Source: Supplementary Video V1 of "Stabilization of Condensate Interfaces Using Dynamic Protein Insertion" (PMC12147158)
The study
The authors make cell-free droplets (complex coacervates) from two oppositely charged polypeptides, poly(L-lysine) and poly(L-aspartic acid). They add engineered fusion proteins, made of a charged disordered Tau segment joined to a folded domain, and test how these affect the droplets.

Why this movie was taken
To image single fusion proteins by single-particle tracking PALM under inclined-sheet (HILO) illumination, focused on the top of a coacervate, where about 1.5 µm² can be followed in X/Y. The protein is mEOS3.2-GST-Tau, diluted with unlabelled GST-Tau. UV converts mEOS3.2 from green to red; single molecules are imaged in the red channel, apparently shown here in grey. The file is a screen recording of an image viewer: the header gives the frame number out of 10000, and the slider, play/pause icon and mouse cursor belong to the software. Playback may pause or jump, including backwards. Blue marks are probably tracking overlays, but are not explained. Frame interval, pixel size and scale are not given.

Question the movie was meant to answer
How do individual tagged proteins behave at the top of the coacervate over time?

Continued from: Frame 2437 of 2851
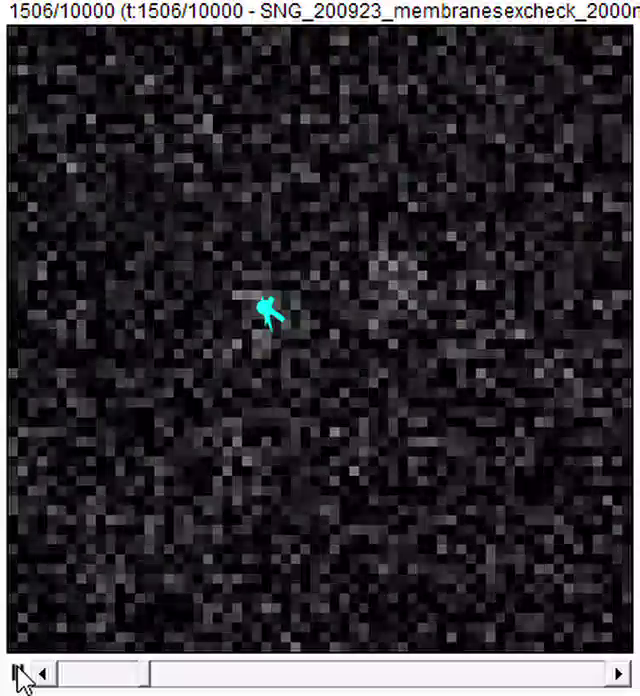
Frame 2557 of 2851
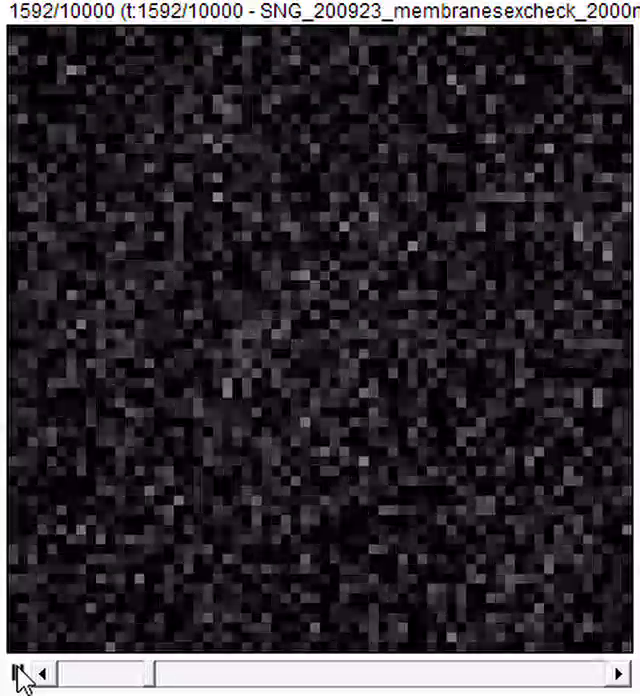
The mEOS3.2-GST-Tau molecule at one side of the droplet cap is followed to acquisition frame 1514 before it disappears. Its single mark has now lasted at least 18 acquisition frames since 1496, comparable with the molecule lost after 1327, and its trail has spread into spokes over less than two spot widths without net escape. This is a second example of local holding that fits repeated Tau-polypeptide contacts. At 1514 another molecule is tracked about six spot widths away, near the haze of 1506, and it alone remains at 1517.

Both are gone by 1521. Between 1546 and 1556 a bright signal returns within a spot width of the long-held position, again broader than a sharp single molecule, and fades within a few frames. A blinking fluorophore that stayed put, or a new protein at the same part of the cap, could each produce this; the gap of about 40 frames does not choose between them. Apart from brief untracked spots at 1543 and 1588, only weak haze is seen from about 1560 to 1592, and unconverted GST-Tau would be invisible in any case.

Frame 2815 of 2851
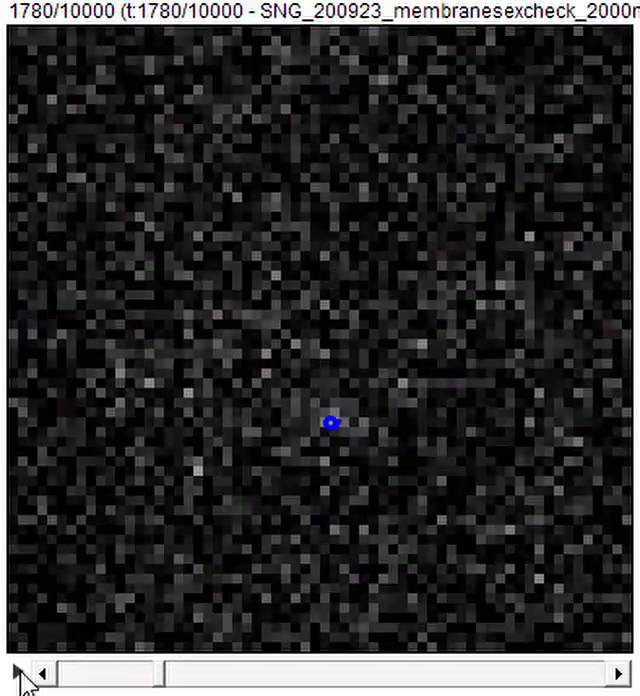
One mEOS3.2-GST-Tau molecule, or a pair following each other, occupies nearly the same place at the droplet cap from acquisition frame 1703 to 1720. A bright signal is marked there to 1706, then again under a new mark from 1709 to 1716, with a trail that folds back over one to two spot widths. At 1720 the spot is still bright within about half a spot width but no longer marked. The break in marking without a clear jump suggests that tracks can end while a protein stays. If it is one molecule it was held for about 17 acquisition frames, similar to the longest tracks earlier, which again fits Tau's repeated contacts with the polypeptides.

Shorter visits surround it. Single molecules are marked at 1602, 1624, 1648, 1655 and 1661, scattered across the cap, then one at 1758. A bright, untracked signal at 1769 shows that the tracks miss some short visits. At 1779 to 1780 a dim molecule is tracked with little trail, nearly five spot widths from the 1720 position. None of this establishes surface anchoring, and the viewer is paused at 1780, so persistence on screen does not measure residence.

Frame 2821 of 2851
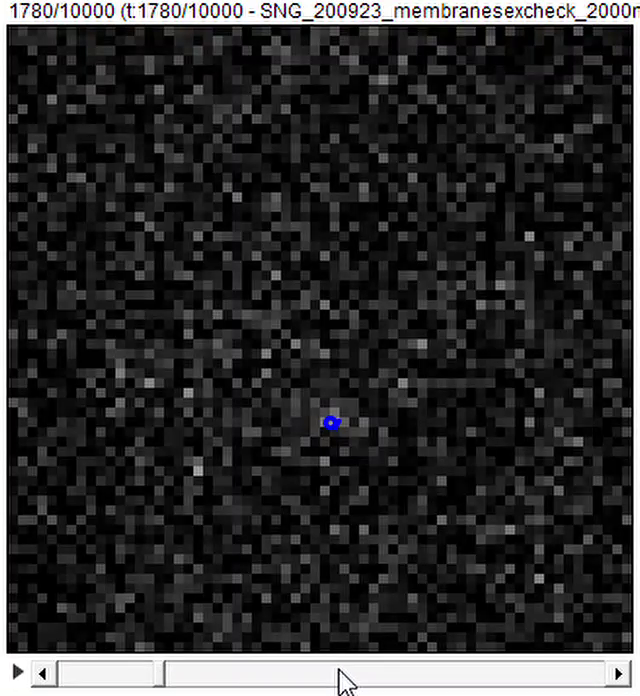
The system gives no new information here: the viewer is held at acquisition frame 1780, so the same single exposure of the mEOS3.2-GST-Tau molecule stays on screen. The protein, its roughly one-pixel trail and the background noise all keep the same pattern, which confirms the pause suspected in the last note. The molecule's apparent stillness is therefore not evidence of binding, and its persistence says nothing about how long Tau's charged segment stays in contact with the polypeptides.

What this exposure does show is unchanged: one dim converted protein, linked over at least a couple of exposures, that had made only small steps near the centre of the droplet cap. Whether it was about to bleach, go dark, leave or keep wandering locally cannot be read from a stopped recording.

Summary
Poly(L-lysine) and poly(L-aspartic acid) condense into a membrane-free liquid, and GST-Tau probably joins it through weak charged contacts along its Tau segment. Only a few mEOS3.2-GST-Tau molecules are red at a time, so each appears almost alone, takes small steps, then bleaches, goes dark or leaves; most of the protein stays unseen. Times here are acquisition frames. The recording opens at 3509 with frequent visits to one central patch, three molecules being marked together at 3581. Playback then jumps back to 1, where a molecule is already lit, and runs to 1780 with sparser, more scattered visits. Marked molecules are present in about 80% of sampled frames from 3509 to 3674, but about a quarter from 1 to 1780. Several proteins hold their place: 322–333, 628–642, about 1307–1327 and 1496–1514 under single marks, and 1219–1235, under two successive marks, if those are one protein. The stretch around 879–945 is the busiest after the jump.

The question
The movie answers this partly. Tracked mEOS3.2-GST-Tau molecules appear mostly one or two at a time, usually move along short folded paths within one to two widths of a single spot, and are lost within a few to about 20 acquisition frames. The clearest evidence is at movie frames 1181–1201, 2141–2166 and 2421–2446. This fits protein slowed by transient Tau–polypeptide contacts, but a few trails run further, and broad signals suggest faster or out-of-focus protein that tracking undercounts. Marks often change while a spot stays put, so track length is not residence time. The droplet edge cannot be seen in single frames. Averaged over 1–1780, the faint signal outlines a round area about five spot widths across, bright along one side. Its rim is only slightly brighter than its middle elsewhere, and detections are not significantly fewer in the middle, so this does not establish a surface layer. Without a frame interval, pixel size or control protein, diffusion rate, surface anchoring and true confinement remain unproven.

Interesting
Detections are more frequent and more central at 3509–3674 than at 1–1780. More UV conversion, a focus nearer the droplet's apex, or a few blinking molecules could explain this; accumulation of protein is possible. Low confidence in any one cause. Image the unconverted green channel and log UV dose and focus.

Signals return to the same places, as at 879–945. Once reappearances within roughly a hundred acquisition frames are merged, the remaining repeats are no closer than expected from their distances to the droplet centre. Blinking by proteins that hardly move is therefore a simpler reading than fixed binding sites. Moderate confidence. Measure dark times with immobilized mEOS3.2; about three gaps per molecule are reported elsewhere [PMC7536177].

Some proteins are held for about 20 frames while most vanish sooner. In related condensates GST-based surfactants adsorb better because GST dimerizes and oligomerizes [PMC12424167], so paired Tau anchors might hold longer; chance survival before bleaching is as likely. Low confidence. Compare monomeric GST mutants, reducing agent and several salt concentrations, with bleaching controls and tethered droplets, since drift of a whole condensate can distort step sizes [PMC12262706].

